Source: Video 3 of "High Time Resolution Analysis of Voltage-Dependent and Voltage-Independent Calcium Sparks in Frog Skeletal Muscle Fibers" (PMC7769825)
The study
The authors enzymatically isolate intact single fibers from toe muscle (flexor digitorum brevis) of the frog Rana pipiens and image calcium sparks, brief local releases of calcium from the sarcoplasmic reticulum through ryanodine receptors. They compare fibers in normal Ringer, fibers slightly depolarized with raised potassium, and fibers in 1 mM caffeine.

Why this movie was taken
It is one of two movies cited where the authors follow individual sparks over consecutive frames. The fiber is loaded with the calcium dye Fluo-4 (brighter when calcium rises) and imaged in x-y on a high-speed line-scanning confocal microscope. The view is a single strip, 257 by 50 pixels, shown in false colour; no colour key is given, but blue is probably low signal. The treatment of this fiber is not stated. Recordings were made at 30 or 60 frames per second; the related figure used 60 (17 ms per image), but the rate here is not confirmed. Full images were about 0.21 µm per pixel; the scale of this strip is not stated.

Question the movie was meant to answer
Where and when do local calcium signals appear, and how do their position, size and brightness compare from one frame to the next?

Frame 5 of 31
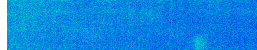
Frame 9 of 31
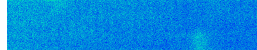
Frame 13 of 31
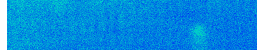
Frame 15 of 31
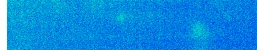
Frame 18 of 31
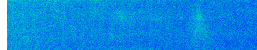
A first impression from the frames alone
The travelling event looks like a relay of spark-length releases with roughly even timing. Frames: brightness peaks near frames 7, 12-14, 21 and 27, so intervals are about 6-8 frames, with dimmer, drawn-out phases between. The isolated mid-strip spark in the same recording is visible for about 6-7 frames. This comparison does not depend on the frame rate. Inference: the long event may be about four ordinary sparks in series, each site becoming strong as the previous one fades, and not one channel group held open. A hand-over near the end of each spark would imply a delay from diffusion or a slow trigger. Four peaks in noisy data cannot establish a rhythm.

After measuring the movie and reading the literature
Travelling calcium spark moves in bright steps
In one frog muscle fibre, one travelling calcium signal crosses the view in bright pulses at successive spots, more like a relay than a steady gliding source, but its spots stay lit longer than lone sparks and the beat is not shown to be regular.

Untested first: I did not compare relay and gliding models on Video 2, simulate a pulsing glider, or simulate a relay of ordinary sparks. No measurement here identifies the trigger. The claim covers one event in one fibre strip, with a second similar event in Video 2.

Frog muscle fibres release calcium in brief sparks, and some travel. The first reader proposed a relay of about four ordinary sparks in even time. The pulses are real and a relay fits best, but ordinary spark length and even timing are not supported.

The signal moves about 27 pixels along the Z-line direction, then shifts sideways by about 7 pixels, most of a sarcomere. Its peak brightness rises and falls at frames 7, 12-14, 21 and 27, beyond fitting error; the total signal does not dip in the same way. Frames are distinct and noise is uncorrelated in time.

In models where calcium is released, spreads and decays, a glider of constant strength fits worse than four to six fixed sites opening in turn. A glider of free strength recovers the same pulses but still fits less well. Smooth motion was not mistaken for a relay in 2 of 2 simulations. Against this, three sites do worse than most gliders, and purely descriptive fits favoured an asymmetric moving shape. A chain of closely spaced weak and strong clusters remains possible.

With four sites, onsets in view are about 6.7 frames apart; with six, which fit better, spacing is uneven. The Video 2 event is also uneven.

Six of six lone sparks stay above half peak for 4.4-5.4 frames; the main relay positions for 8.5-10.6 and the last for 6.6. Modelled open times lean the same way but overlap. Overlap of neighbours could explain some or all of this.

Strip frames are probably much faster than the stated 30 or 60 per second: sparks in the full-field movie vanish within a frame, but fade over about 20 frames in strips. This is inference.

The source paper already reports travelling sparks and attributes them to calcium opening neighbouring channels; Figure 9A shows an event dimming and relighting elsewhere. The same group later argued for sequential gating, and saltatory propagation is described in heart cells. What remains is site-by-site timing of one event: a new example of a known mechanism. Whether recruited sites truly stay open longer needs many events.

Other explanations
1. Smoothly moving source of constant strength: BIC 2329-2451 against 1913-2100 for 4-6 sites. About 2%.

2. Moving source with pulsing strength (a near-continuous chain of clusters of varying density, or a front passing in and out of focus): BIC 2175, worse than 4-6 sites but better than 3, and the descriptive moving shape did well. Not excluded; no simulated test. About 20%.

3. Independent sparks in line by chance: the field is rich in sparks, but ordered adjacent foci overlapping in time in one column make this unlikely; no chance rate was calculated. About 3%.

4. One channel group held open with diffusion: one fixed source gives chi2/n 4.18 and cannot shift 27 px with new foci. Under 1%.

5. Noise or splicing: not seen.

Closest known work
Nearest opened: PMC7769825 (source): the same travelling events and the same explanation. Left as new: site-by-site timing of one event, and the comparison of its foci with lone sparks.

PMC13297114 (same group, 2026, opened): frog line scans; stepwise rise, sequential activation of neighbouring units within single sparks, not micrometre-scale travel. It cites Zhou et al. 2005 (J Gen Physiol, "Concerted vs. Sequential") for sequential propagation needing parajunctional channels present only in frogs; I could not open that paper, and it may already contain such relays.

PMC3630194 (opened): heart cells; fire-diffuse-fire over 1-2 um and a spark centre moving about 0.5 um in 20 ms. It cites Keizer 1998 on saltatory waves (not opened). Different tissue.

PMC10205181 (opened): triggered saltatory recruitment of RyR2 clusters in rat heart.

PMC8373864 (opened): bee muscle sparks; no relay timing in the passages read.

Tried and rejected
Even rhythm: three intervals, dependent on site number, uneven in Video 2. Ordinary spark length: half-peak durations exceed those of lone sparks. Single 2D Gaussian per frame: descriptive only, merges foci and tails. Fixed Gaussians with free time courses: too flexible, and lost to the asymmetric moving Gaussian. Last x190 focus: one-site fit gave 11 frames, contaminated by x198. Site number: BIC still falling at six sites, so not determined. Decay constants are unknown, so open times are ranges. Residual misfit remains (chi2/n 1.1-1.3 in the main 4-6-site fits; 1.4-2.4 in the a check refits). Some "lone" Video 2 sparks lie within tens of pixels of other activity, and one at the strip edge is only partly seen.

